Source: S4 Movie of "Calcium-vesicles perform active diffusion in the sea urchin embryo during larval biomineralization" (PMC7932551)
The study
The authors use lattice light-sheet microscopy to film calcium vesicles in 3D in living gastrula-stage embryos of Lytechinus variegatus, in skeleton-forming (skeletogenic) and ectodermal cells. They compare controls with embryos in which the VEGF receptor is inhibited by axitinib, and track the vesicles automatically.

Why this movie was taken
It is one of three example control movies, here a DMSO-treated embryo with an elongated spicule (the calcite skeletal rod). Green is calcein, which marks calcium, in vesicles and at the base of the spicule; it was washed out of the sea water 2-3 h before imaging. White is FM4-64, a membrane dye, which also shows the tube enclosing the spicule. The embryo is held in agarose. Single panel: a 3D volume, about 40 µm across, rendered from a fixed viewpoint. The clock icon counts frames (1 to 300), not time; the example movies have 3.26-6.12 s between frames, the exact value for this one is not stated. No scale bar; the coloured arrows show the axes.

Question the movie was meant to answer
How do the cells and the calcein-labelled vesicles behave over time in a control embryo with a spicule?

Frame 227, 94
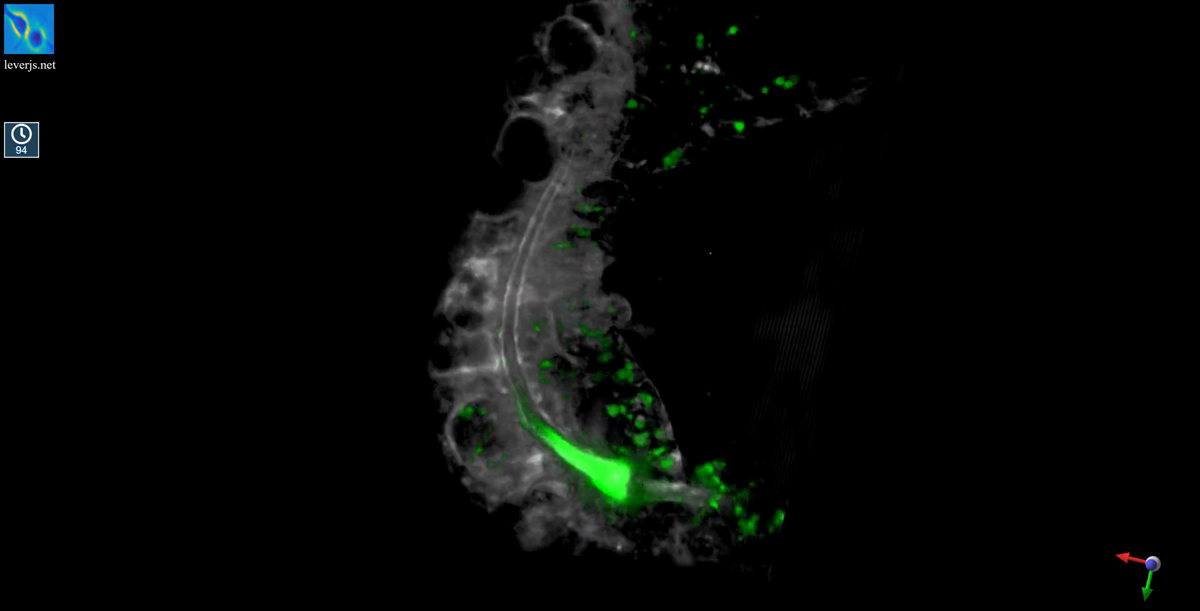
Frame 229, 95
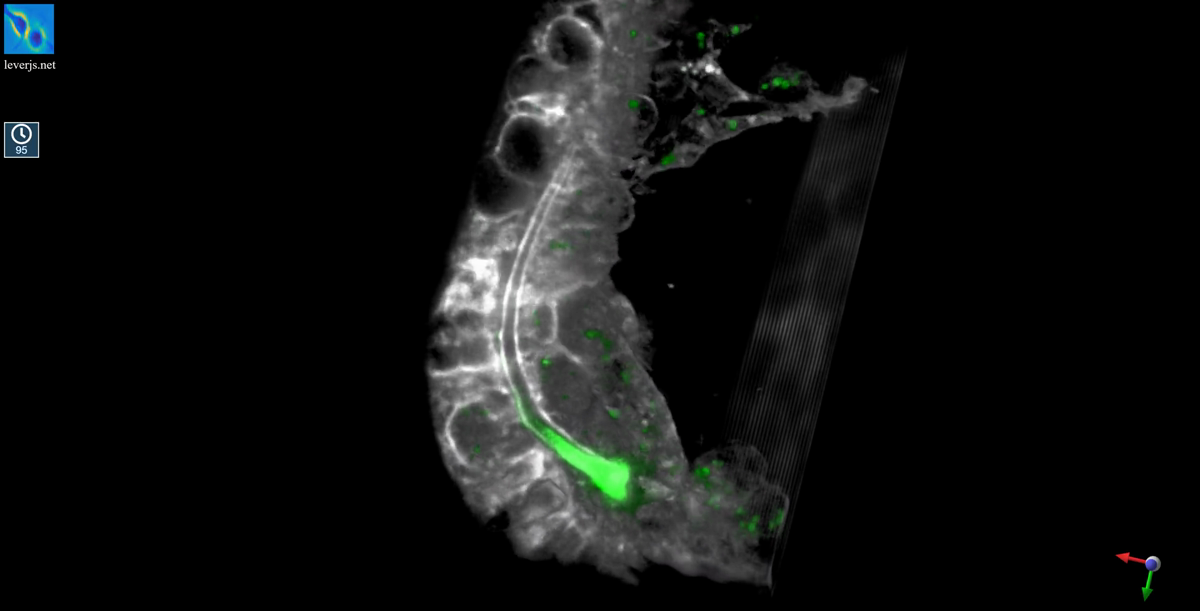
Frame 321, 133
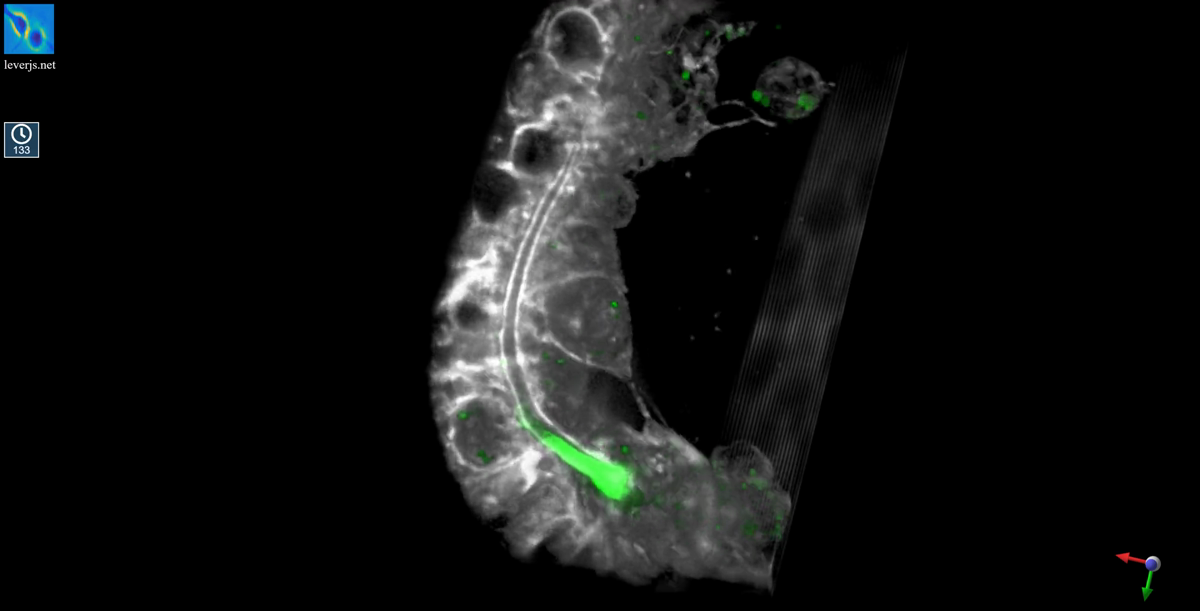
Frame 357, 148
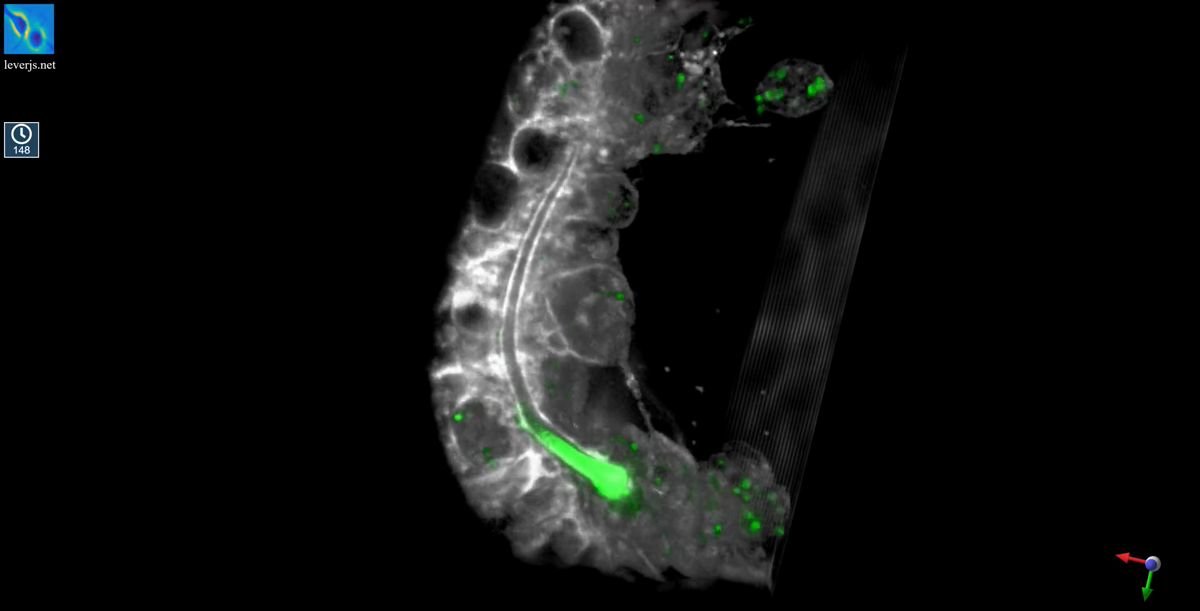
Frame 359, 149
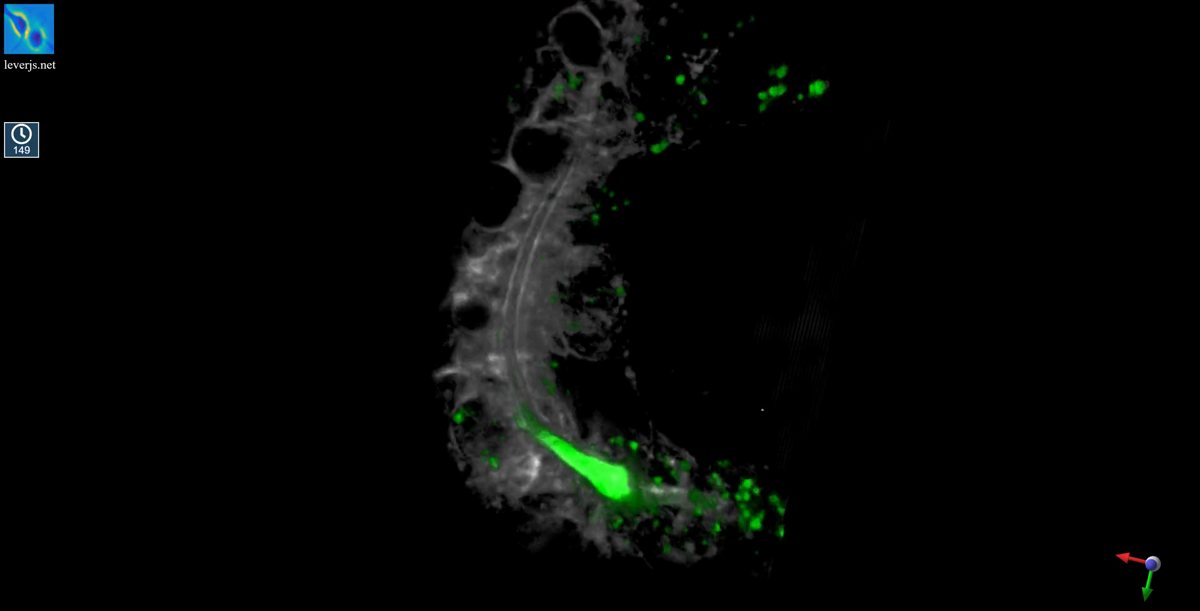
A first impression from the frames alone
Labelled calcium vesicles dwindle beside the rod but not elsewhere. Seen: in three views with similarly dim FM4-64 (clock 94, 149, 289), my earlier counts of calcein spots beside the rod were about 45, 23 and 10. Counts beyond the base (20, 24, 21) and in the blastocoel (14, 16, 14) stayed level. Inference: uniform bleaching should lower all three groups, so cells touching the rod may be using, exporting or relocating old labelled cargo while other cells store theirs. No vesicle was seen entering the rod. Only three single frames are compared, and the flanking cells also retract and change depth, so loss from view remains a serious alternative.

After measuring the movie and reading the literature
Wandering cell thins out beside the rod
Glowing calcium vesicles become fewer beside the skeletal rod in this one rendered movie, but half of the counted loss (19 of 38 spots) is where a vesicle-filled mobile cell thins and draws back, so the movie does not show that rod-side cells use up or export their calcium.

Sea urchin skeleton-forming cells load calcium into vesicles and pass mineral to the growing rod. The first reader saw labelled vesicles dwindle beside the rod but not elsewhere, and suggested use, export or relocation. The deciding tests, tracking vesicles and counting in raw 3D stacks, could not be run here, so cause remains untested.

The counts reproduce in this one movie. In three frames with dim membrane dye I count 50, 21 and 12 spots beside the rod, 23, 28 and 20 beyond its base and 15, 19 and 12 in blastocoelar cells. The fall survives every threshold. Uniform fading fits poorly, if display gain was constant.

The meaning changes when the rod-side group is divided. Half its spots lie where a vesicle-packed cell bulges up early. Between frames 235 and 319 the cell body there thins to strands and leaves a gap. That zone holds 19-26 spots up to frame 227 and 8 at 359, and accounts for 19 of the 38 spots lost by 699. Fig 3A arrowheads this cell, early in the movie, as a rapidly moving free mesenchymal cell, and the text describes such cells as non-skeletogenic. That it is the same cell throughout, and that vesicles left with it, is inferred. Spots beyond the base rise by only 5 while the zone loses 17, and a wider zone also falls, 34 to 13, so transfer is not shown.

The remaining shaft zone falls 25, 13, 6, and the brightest rod-side spots dim. Between frames 227 and 361 the opacity-adjusted decline is confined to the rod side. These results speak for a real local loss. Against it, adjacent frames give 18, 50 and 16 spots through opacity alone, ordinary frames rebound from 7 to 19, rod brightness jumps, and a small ectoderm group falls 12, 9, 1 by the end. I cannot separate turnover from loss from view.

S3, the only other opened movie with a spicule, shows a near-rod dip with level distant counts, then recovery as cells and view change. That makes 0 clear repeats of 4 movies opened, 1 of them testable.

The source paper reports the mobile cell and slower vesicles near spicules; I found no count over time. PMC10994658 counts vesicles at fixed ages, and PMC8704196 reviews passage of mineral to the spicule. Only the unexplained shaft-zone fall would be new. The best reading is one cell's withdrawal plus imperfect visibility, mistaken for depletion in rod-building cells.

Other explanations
(a) Loss from view or rendering as main cause of the shaft-zone part (about 55%). For: threefold change between adjacent frames, cell bodies coming forward, ectoderm falling, partial rebounds. Against: dim frames 547-699 stay low at similar opacity. (b) Uniform fading with a fixed threshold, alone: under 10%. For: scaling frame 227 by 0.4 cuts upper-shaft spots 20 to 4, and rod-side top spots do dim. Against: it should also cut beyond-base 23 to 8 and blastocoel 15 to 9, not seen; their top spots do not fade (82 to 89; 92 to 106). Assumes constant display gain, not established. (c) Real consumption, export or deposition as a material contributor: about 20%. For: shaft zone falls 25/13/6 and rod-side spots dim while beyond-base and blastocoel hold; S3 shows a temporary near-rod dip with far spots level. Against: no entry into the rod seen, growth slow in agarose, ectoderm falls too, S3 recovers. Not excluded by these data.

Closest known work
Nearest opened: PMC7932551 (source). Same: this movie, the fast mobile cell, slower vesicles near spicules. Differs: no time course of counts found. It cites its ref 18 (not opened) for more vesicles under VEGFR inhibition once normal spicules form. PMC10994658 (opened in passages): calcein vesicle number at 1 and 2 dpf with and without ROCK inhibition; fixed ages, no time course within an embryo. PMC8704196 (opened in passages): review; calcein enters all cells by endocytosis and ACC particles pass to the syncytium and spicule; makes export plausible, does not show depletion. PMC5986267: not opened. Left as new: only an unexplained fall of 25/13/6 spots in the shaft zone of one rendered movie.

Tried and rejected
Threshold sweep (fall persists, against my reading as pure threshold effect). Simulated uniform fading (does not fit stable groups). Log counts against time and white level, frames 227-700: rod-side -0.26, ectoderm -0.25, beyond -0.13, blastocoel -0.06 per 100 frames; but for 227-361 rod-side -0.55, ectoderm +0.37, beyond +0.06, so in that interval the fall is specific to the rod side, against general fading or loss. Empty-region green as gain check: zero in S4, uninformative. Rod as bleaching reference: unusable, brightness jumps. Distance-binned S3 counts: dip then recovery.

